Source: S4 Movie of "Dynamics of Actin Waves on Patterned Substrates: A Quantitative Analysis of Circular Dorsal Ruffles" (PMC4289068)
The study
The authors film circular dorsal ruffles (CDRs), actin-based waves that raise the membrane on the upper side of the cell, in mouse NIH 3T3 fibroblasts. They compare cells of natural, irregular shape with cells forced into a disk shape, and compare the dynamics with models of actin waves.

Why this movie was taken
It is one of four example cells of natural shape that differ in size and form. The cells are probably NIH 3T3 X2, a modified line in which more cells form CDRs than usual; the caption does not name the line. Cells were spread on plasma-treated glass in medium that, for this type of experiment, contained serum, with no growth factor added as a stimulus. Single panel, phase contrast, no fluorescent marker; in phase contrast, the dark line of a CDR corresponds to high actin. Printed clock 0.0 to 59.6 min, about 9 s per distinct frame (worked out from the clock; frames are repeated in the file). 37°C. Scale bar 25 µm.

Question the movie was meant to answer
Where do CDRs appear on this cell, and how do their shape, size and movement change over time?

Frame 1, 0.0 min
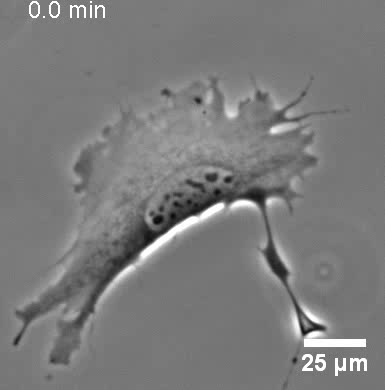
This is a single fibroblast, whose actin cortex can form circular dorsal ruffles: closed or arc-shaped fronts where polymerising actin lifts the upper membrane into a travelling wall. In other work, these fronts depend on PI3K and Rac signalling, which drives Arp2/3-branched actin, and they are linked to macropinocytosis and receptor uptake. How they travel is debated: as pulses in an excitable medium, or as fronts between two stable cortical states, which later work on NIH 3T3 fibroblasts favours (PMC5481797). In either case the cell's outline and its thick nuclear region should constrain where they can run. Here no growth factor is added, so any ruffle would arise in serum alone, and the movie asks where it starts and how it travels.

At present the cell is well spread and asymmetric. A broad, thin lamella, the likely territory for waves, fans out from the nucleus to a convex margin with small lobes and spiky protrusions. The opposite edge is thick and smoothly concave, probably held taut by contractile actin bundles between adhesions, and a long thin process still extends from one end of it. The elongated nucleus, with many phase-dark bodies that are probably nucleoli, lies against this edge and is unusually large, over 40 µm long, possibly from polyploidy. No dark line crosses the lamella, so no dorsal ruffle is evident yet; the darker patches at the margin are more likely peripheral ruffles or lobes.

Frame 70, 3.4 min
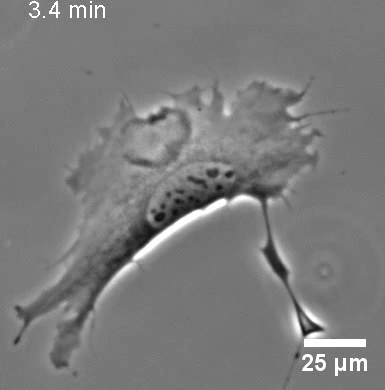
The fibroblast has fired its first circular dorsal ruffle, with no growth factor added. Actin first gathers as a small patch in the thin lamella between nucleus and convex margin, faint at 1.2 min and a filled spot about 8 µm wide by 1.7 min. By 2.3 min it has opened into a ring, now about 28 by 23 µm, so the front advances at roughly 5 µm/min.

Arp2/3-driven polymerisation probably continues at the rim while the interior loses branched actin. That hollowing would fit an excitable wave with a temporarily refractory interior, but equally a front that switches the cortex into a second, actin-poor state; in other work on these cells, ruffle interiors are depleted of cortical actin and stress fibres (PMC5481797). Phase contrast cannot show the signals themselves. The ring is uneven, darkest where it has met the cell margin, perhaps because the membrane folds up there, and faint or broken on the side toward the tail. Its inner side now nears the nucleus, the next likely barrier.

Independently, the lobe near the long spikes has spread, closing the gap beneath them, so peripheral protrusion also continues.

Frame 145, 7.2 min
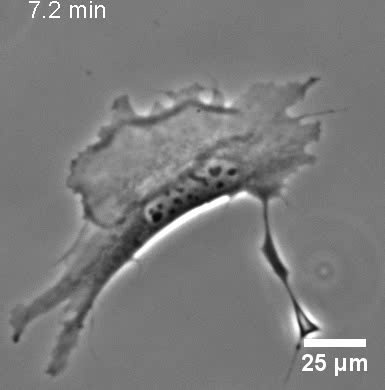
The ruffle has swept most of the lamella as one wave, and the cell's anatomy is now shaping it. The ring lengthened from about 28 to over 70 µm, mainly parallel to the nucleus, because its two long sides met barriers. On the convex side actin now lines the margin as a nearly stationary dark band. The opposite side reached the nucleus by about 4.7 min, slowed and pressed over its near edge, where it is now thin and broken. The end running toward the tail slowed from around 10 to about 4 µm/min.

The other end met the cleft in the margin at about 5.9 min and had opened by 6.2 min, leaving two loose arms that extend into the neighbouring lobe. The cleft probably interrupted the front there.

The thick nuclear region may hinder membrane lifting, or raised membrane tension or depleted actin regulators may slow the whole wave; phase contrast cannot separate these. No second front has formed inside the ring, as expected whether its interior is refractory or has settled into a second, actin-poor state.

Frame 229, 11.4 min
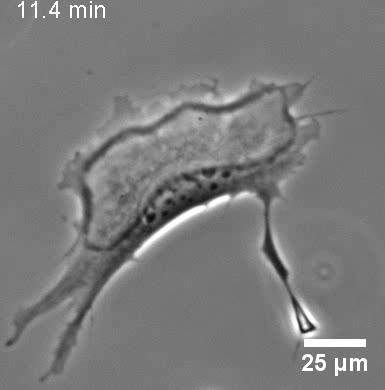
The ruffle has become a single closed front around almost the whole lamella, and its expansion is nearly spent. By 7.9 min the two loose arms had joined in a rounded tip inside the spiky lobe, so the cleft only interrupted the ring briefly. That tip advanced at about 7 µm/min, then slowed to under 1 µm/min near the spikes, while the tail end stalled from about 8.6 min where the lamella narrows. The ring is now about 95 µm long and follows the cell's shape, with its inner side pressed against the nucleus.

The stalled tail end then failed for the first time: its wall faded almost completely from about 9.5 min and re-formed in nearly the same place by 10.8. Other stalled stretches persist as dark bands, so actin assembly and disassembly are probably near balance there, as in wave pinning; in other work on these cells, fronts pinned at the cell boundary can likewise stall for long periods (PMC5481797). On the margin toward the tail, the front moved inward by roughly 5 µm after 10.0 min, leaving a thin, pale fringe of membrane outside it. This may be the start of contraction, possibly driven by membrane tension or limited actin regulators, but other sides still hold position.

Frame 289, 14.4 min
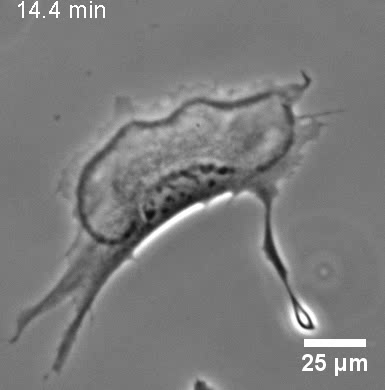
The ruffle has stalled as a closed front, with actin assembly and disassembly near balance but constantly renewed. The ring is still about 93 µm long, and most of its outline has moved no more than 2-3 µm, some of it outward, so the inward shift I flagged as possible contraction did not continue.

Locally the balance tips both ways. Around 12.4 min the front facing the tail almost vanished, as did part of the nuclear side near the spiky lobe. Both re-formed by 13.4 min, the tail end rounder and about 3 µm further in. The convex side also thinned and kinked at 13.4-13.9 min before mending, while a gap has now opened beyond the nucleus. Such repair suggests the signalling pattern outlasts individual stretches of raised membrane, though brief flattening could look the same.

The smoother outline may reflect membrane tension or curvature-dependent front speed. Meanwhile, one tail tip retracted about 6 µm and a marginal spike curled, so the periphery may be losing adhesion in places.

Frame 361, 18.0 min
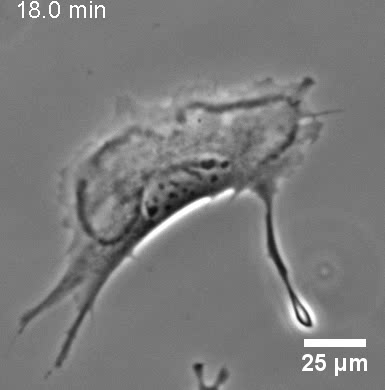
The ruffle is still a stalled wave pinned near the edges of the lamella, but its front is now less continuous. Until 17.4 min, losses were local and quickly mended: the convex side broke at 15.0 min and closed by 15.6, and the nuclear side of the tail end faded at 16.2 and returned by 16.8. The gap beyond the nucleus also closed, and the inner front became a clearer line along the lamella-facing edge of the nucleus.

By 18.0 min, gaps of roughly 10 µm have opened on the convex side and toward the tail, the spiky-lobe end is beaded, and the join beyond the nucleus has faded again. Surviving arcs have shifted only 2-3 µm, so the wall is failing in place rather than contracting. Actin disassembly probably outpaces Arp2/3-driven renewal there; whether this starts a collapse is unclear, since earlier breaks healed.

The outer tail tip retracted about 4 µm, leaving a thin fibre, consistent with continued adhesion loss.

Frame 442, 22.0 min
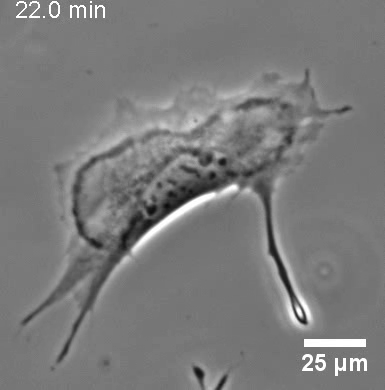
The stalled ruffle has not collapsed: its wall keeps failing and re-forming, but it is now giving ground on the convex side. The tail-side gap closed by 18.7 min and the convex gap by 19.4. The front then pinched inward near the spiky lobe, and that end faded at 20.0. It recovered by 20.7 min, just as new breaks opened on the convex and tail-facing sides, and these too had mostly closed by 21.4.

After that last repair, the middle of the convex front lay about 7-10 µm closer to the nucleus, giving the ring a waist. The actin wall probably reassembled further in rather than sliding there as one intact front. Local membrane tension or depleted regulators could favour this. Meanwhile the tail end held or moved slightly outward, so contraction is not uniform.

By 22.0 min a new opening separates the tail end from the nuclear side, which is ragged. Outside the waist, the thin margin shows rounded lobes, and one spike has thickened, so peripheral protrusion continues independently.

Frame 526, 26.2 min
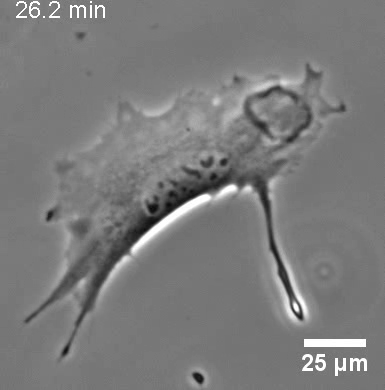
The stalled wave has finally collapsed, pinching at its waist into two separate fronts. At 22.8 min the convex wall fell back toward the nucleus and fragmented; by 23.4 min each half had sealed into its own ring, so the waist was an early sign of fission.

The tail-side ring closed steadily, from about 30 µm to 17 µm across by 24.8 min. Its radius shrank at roughly 4-5 µm/min, similar to the initial outward speed. Its wall thickened, probably as actin and folded membrane concentrated on a shorter perimeter. It buckled at 25.6 min and was gone by 26.2, leaving a diffuse dark patch. In other work such closure can form macropinosomes; none is clearly identifiable here.

The other ring shrank more slowly and withdrew from the nucleus into the spiky lobe. It is still closed, about 27 by 23 µm. Different fates suggest local control, perhaps by membrane tension or Rac/PI3K activity, rather than one cell-wide shutdown. The vacated lamella shows no new front yet.

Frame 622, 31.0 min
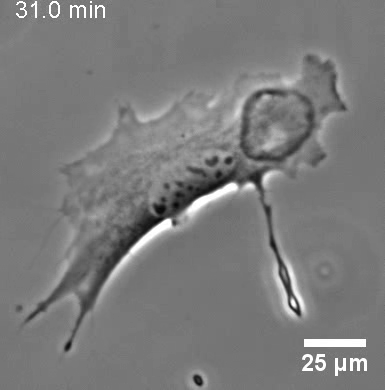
The surviving ruffle has reversed: instead of closing like its tail-side sister, it has repaired itself and is expanding again. At 27.0 min its wall was lost on the side facing the convex margin and far lobe, leaving a U-shaped arc, but a new wall had formed there by 27.4, about 4 µm further in. The ring stayed about 20 µm wide until 28.6 while its nuclear side advanced roughly 7 µm, and a gap facing the lamella opened at about 27.8 and healed by 29.2. It then widened to about 29 µm by 31.0, each side moving near 2 µm/min, under half the first wave's speed. Actin assembly probably recovered as local regulators or excitability returned; phase contrast cannot show which.

The same end of the cell is also protruding: membrane has filled in between the spikes, and a new lobe has spread near the long process. Meanwhile the tail-side margin has withdrawn by about 6 µm, leaving thin fibres, and the nucleus has shifted about 3 µm toward the ring. Shared Rac activity could link ruffle and protrusion, but that is a guess. The lamella vacated by the collapsed ring remains quiet.

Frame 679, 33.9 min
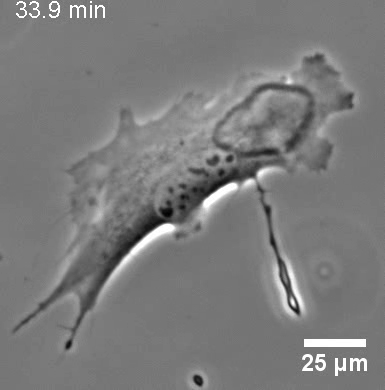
The ruffle is now travelling rather than swelling evenly, and its tail-facing end is re-entering the lamella it vacated. That end advanced about 11 µm alongside the nucleus, speeding up from roughly 2 to about 6 µm/min, close to the first wave's outward speed. The far end, in the spiky lobe, barely moved, so the ring stretched from about 30 to 43 µm long. This fits cortex that has regained excitability since the first wave collapsed there, though lower membrane tension would also fit.

The wall facing the convex margin opened at 32.0 min and closed by 32.5 along a more oblique line, initially dented, again suggesting re-formation rather than sliding of one intact front. The nuclear side has become patchy since about 33.0 min, and a narrow gap remains toward the lobe by the long process.

Both lobes at that end spread about 3 µm further and a small flap has grown from the concave edge, while the tail-side margin keeps withdrawing. Protrusion is thus becoming biased toward the ruffling end.

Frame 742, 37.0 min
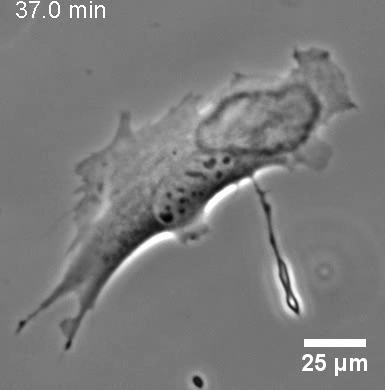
The ruffle is stalling for a second time, again as a closed front that keeps being repaired. Its tail-facing end ran about 8 µm further along the nucleus by 36.0 min, slower than the 6 µm/min peak, then stopped. The far end gained only about 3 µm, so the ring is now some 50 µm long but no wider. It is stopping well inside the lamella, not at a margin, so geometry alone does not explain this; rising membrane tension or limited actin regulators are plausible.

As the advance ended, the tail-facing wall nearly vanished at 36.5 min and had re-formed, still thin, by 37.0. The nuclear side also broke up around 35.5 and closed again. A faint band crossed the interior at 35.5 but soon dispersed, so it was not fission.

The lobes beyond the ruffle have paled, and the far one now draws in between pointed corners, suggesting protrusion is easing there. The concave-edge flap persists and a small one grew on a tail branch, so the protrusive bias I described is weaker than I suggested.

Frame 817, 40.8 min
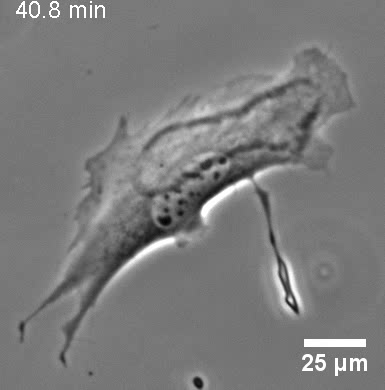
The ruffle's second stall was only a pause: the wave has broken into a run through the lamella left quiet since the first collapse. Its tail-facing end advanced nearly 30 µm, at about 4 µm/min until 38.3 min and then faster, averaging close to 9 µm/min, near the first wave's peak for that direction. Whatever capped it, tension or limited regulators, was therefore reversible. Cortex there can evidently carry the wave again after about 15 minutes; recovery of Rac/PI3K signalling, actin regulators or the resting cortical state would each explain this.

The growth is strongly directional. The ring is now about 80 µm long but still only some 20 µm wide, and its far end holds. From about 39 min its inner wall crosses over the nucleus, lying on the line of nucleoli rather than along the lamella-facing edge, so the nuclear region slows or steers the front without excluding it. The leading end has become faint and wide, and a gap has opened at the corner next to the far lobe, so the wall is again discontinuous in places.

That lobe's pointed corners have blunted and the concave-edge flap dwindled to a spike before new membrane appeared, so peripheral protrusion fluctuates without clearly following the wave.

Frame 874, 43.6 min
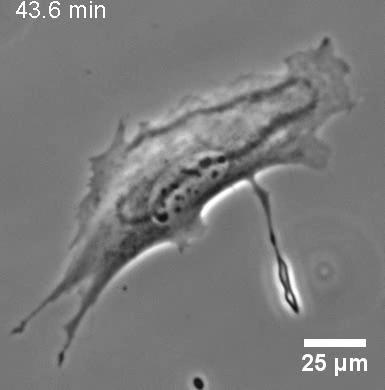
The wave has retaken most of its first territory while giving ground at its origin end, so over these minutes it is translating more than expanding. The tail-facing front covered roughly 9 µm by 41.8 min, then only about 4 µm in the next 1.8 min. It slowed near the tail end of the nucleus, where the lamella narrows. The ring is now about 95 µm long, close to its first maximum, which hints at geometry as a limit, though a temporary pause would look the same.

At the opposite end, the gap by the far lobe closed by 41.3 min, but the corner facing the lobe beside the long process broke at 41.8-42.2 and the wall re-formed up to 13 µm further in. That end tapered from about 28 to 10 µm wide, as actin disassembly probably won there first. The convex front edged a few µm outward, but the wall facing the tail-side margin remains faint.

The inner front still runs over the nucleus, now along most of its length, though nucleoli obscure it; the nucleus therefore looks like a partial barrier.

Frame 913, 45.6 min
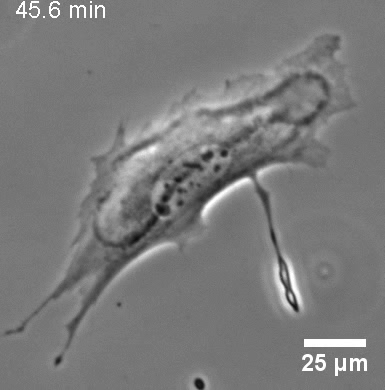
The wave has resumed its run. Both ends have re-expanded while its middle narrows, and the ring is now about 113 µm long, well past its first maximum, so the narrowing lamella is not a fixed limit. The tail-facing wall faded at 44.0-44.3 min, then re-formed further out and sharpened by 45.0, a gain of roughly 12 µm that slowed afterwards. A heavy wall now joins this wide, rounded end to the nucleus's tail end.

At the origin end, the narrow tip rounded into a bulb about 20 µm across and edged outward. Behind it, the inner wall kinked at 44.3, faded and re-formed closer to the convex front, which itself shifted inward by about 4 µm. The resulting neck nearly closed by 45.0 and is still only some 6 µm wide. It resembles the waist that preceded the first split, but the bulb has not clearly separated. Actin renewal probably favours the rounded ends, perhaps through local tension or Rac/PI3K activity, while the inner wall beads and the convex front opens midway.

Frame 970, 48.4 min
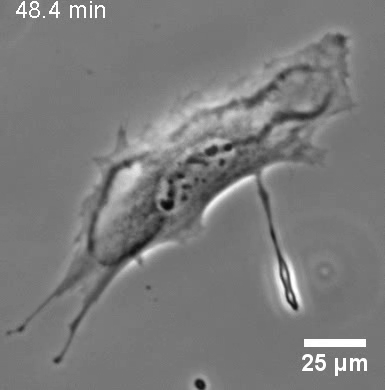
The wave has rescued its neck instead of splitting there, while a new weak point has developed beside the nucleus. From 46.6 min the inner wall re-formed as a beaded line nearer the nucleus and then sharpened, widening the neck to about 12 µm. The bulb therefore stays joined, so a waist like the earlier one does not commit the wave to fission.

The tail end pushed on by roughly 8 µm, at about 3 µm/min, and now lies against the concave edge. The wall facing the tail-side margin, long faint, has become strong, so Arp2/3-driven renewal has probably recovered there.

The convex front, meanwhile, closed by 46.6, broke beside the nucleus at 47.0 and mended faintly. By 48.4 it was weak again and about 6 µm further in, with the tail-side wall hooking inward beside it. This repeats the pattern before the first split, perhaps because tension or scarce regulators limit the long, stretched side. The bulb's outermost wall has also faded.

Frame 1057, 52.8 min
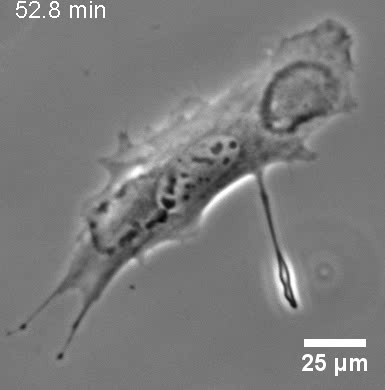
The wave has split a second time, at the weak point beside the nucleus flagged last time. By 49.2 min the hooked tail-side wall had met the convex front at the nucleus's tail end, closing off a tail-side ring. The remaining stretch then failed: its convex wall fell back toward the nucleus and faded from 49.9 min, and by 52.1 the far part had sealed as its own ring in the spiky lobe. The nuclear outline is now clearer, probably because little ruffle remains over it.

The rings again differ. The tail-side one has shortened from roughly 53 to 35 µm, largely because its corner beside the nucleus fell back by about 10 µm. Its tail-facing wall vanished around 50.2 min and returned as beads by 52.2, and the whole outline is now a chain of thick, separate patches. Actin renewal there is evidently patchy, but earlier gaps have mended, so the patches alone do not show whether it is closing or dispersing. The lobe ring has drawn its trailing end up by about 7 µm since 52.1 and rounded to roughly 29 µm, although its outer wall is faint. A second split in nearly the same place suggests that cell geometry biases where the wave divides.

The far lobe has also protruded about 5 µm, so protrusive activity again coincides with a ruffle at that end.

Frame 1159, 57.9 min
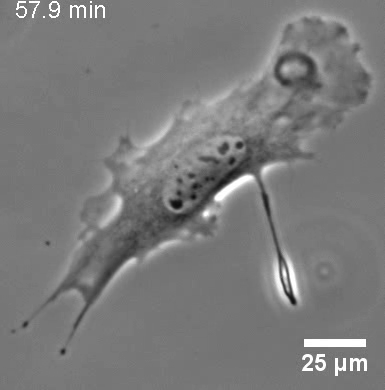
Both ruffle rings are now closing inward, and the tail-side one has finished. Its patches rejoined by 53.6-54.5 min into a smaller ring, which shrank from roughly 33 to 14 µm by 55.4 at about 3-4 µm/min in radius. It became a dark spot at 56.2 and had faded out by about 56.6, much like its predecessor. As it closed, the convex margin beside it indented, possibly pulled in by contraction, leaving a thin flap outside.

The lobe ring sealed its outer wall by 53.6, then contracted more slowly, at nearer 1.3 µm/min, to about 17 by 14 µm with a thick wall, so it is no longer behaving as a lasting survivor.

Meanwhile the far lobe has fanned out up to 8 µm, growing faster after 56 min than before, a ruffled flap has grown on the concave edge, and the nucleus has shifted about 3 µm lobeward. Shrinking ruffles may free actin or membrane for lamellipodia, but this is a guess: the lobe was already growing before the rings began to close, and in other work dorsal and peripheral ruffles use partly different activators, WAVE1 and WAVE2 (PMC11507850).

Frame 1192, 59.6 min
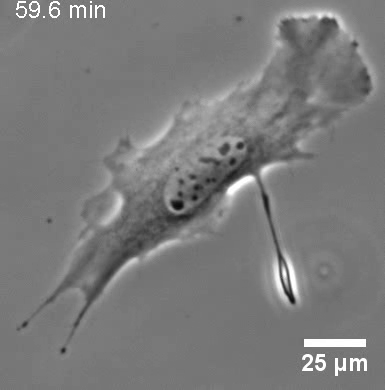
The last ruffle has closed, ending a wave lineage that began as one spot at about 1.2 min. The lobe ring sped up from the 1.3 µm/min I reported, shrinking from about 17 to 10 µm across by 58.7 at roughly 4 µm/min in radius, so its slowness was not lasting. Closure was lopsided: the wall facing the far lobe moved some 9 µm while the one by the convex margin barely shifted, perhaps anchored there. The ring became a diffuse dark patch by 59.0 and was gone by 59.3, leaving no clear macropinosome.

Peripheral actin remains active. The far lobe is squarer, with dark ruffles at its corners and broad shadows running inward between them, probably thicker or folded cortex rather than a new ring. The concave-edge flap has flattened and spread, while the margin facing the long process withdrew, leaving thin fibres.

Across the hour, two expansions both split near the nucleus and the tail-side ring closed first each time, suggesting that cell shape guides a self-renewing wave.

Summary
This fibroblast's dorsal actin cortex carries a travelling wall, probably raised by branched-actin assembly under PI3K and Rac, that its surroundings can guide, stall or break. Its expansion, long stalls and inward closure fit fronts between two stable cortical states, as later work on NIH 3T3 cells proposes (PMC5481797), though an excitable wave is not excluded. In serum alone, one spot appeared in the lamella at about 1.2 min, opened into a ring by 2.3 min and expanded at about 5-10 µm/min. By 11.4 min it had reached about 95 µm, following the margin and nucleus, and then it stalled, with stretches of wall repeatedly fading and re-forming.

It pinched in two around 23.4 min. The tail-side ring had closed by 26.2 min, but the ring in the spiky lobe recovered. From about 29 min it re-expanded, retook most of the vacated lamella by 43.6 min and reached about 113 µm at 45.6 min and roughly 120 µm at 48.4 min. A second split followed at 49-52 min. The tail-side ring was gone by about 56.6 min and the lobe ring by 59.3 min. Meanwhile the far lobe fanned out, while the lamella on the tail side narrowed.

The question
The movie answers this clearly for this cell's ruffle positions, shapes and movement, and only partly for what controls them. The only de novo ruffle started between nucleus and convex margin (1.2-3.4 min); all later rings descended from it. It grew from a round ring into an elongated front matching the lamella (14.4 min), split, contracted to about 27 by 23 µm in the lobe (26.2 min), travelled back (33.9-43.6 min), then split and vanished (59.6 min). The margin and nucleus guided it but were not absolute limits: the inner front ran over the nucleus from about 39 to 45.6 min, and the second wave outgrew the first. One unlabelled cell cannot separate geometry from membrane tension or signalling.

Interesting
Wall segments vanished and re-formed within about a minute or so, sometimes several µm away (9.5-10.8, 13.4, 21.4, 27.0-27.4, 44.3-45.0 min). A signalling pattern may outlast the raised wall. The gaps are clear; this meaning is moderately likely. Flattening could mimic loss, but in another cell of this study with labelled actin, stalled fronts also develop gaps in the actin itself. Filming PIP3 and F-actin reporters together would test it.

Both large rings split near the nucleus, and the tail-side ring closed first each time. The nucleus may create a weak point, and the lobe may better sustain actin assembly. With two events in one cell, confidence is low; another cell of this study also shows a ruffle dividing, but there both halves collapsed. Displacing the nucleus, or comparing many cells with repeated splits, would test this.

The cell repolarised: its nucleus moved roughly 11 µm lobeward between 0.0 and 59.6 min, mostly after 43.6 min. The far lobe grew in two phases, at about 26-34 min while the ring beside it recovered and expanded, and from 44 min, fastest at 56-58 min as the last rings closed. Competition between ruffles and lamellipodia for actin or membrane could explain the final burst but not the first phase. The shift is clear, the causal link speculative. Local optogenetic Rac activation, or tracking both structures across cells, would test it.

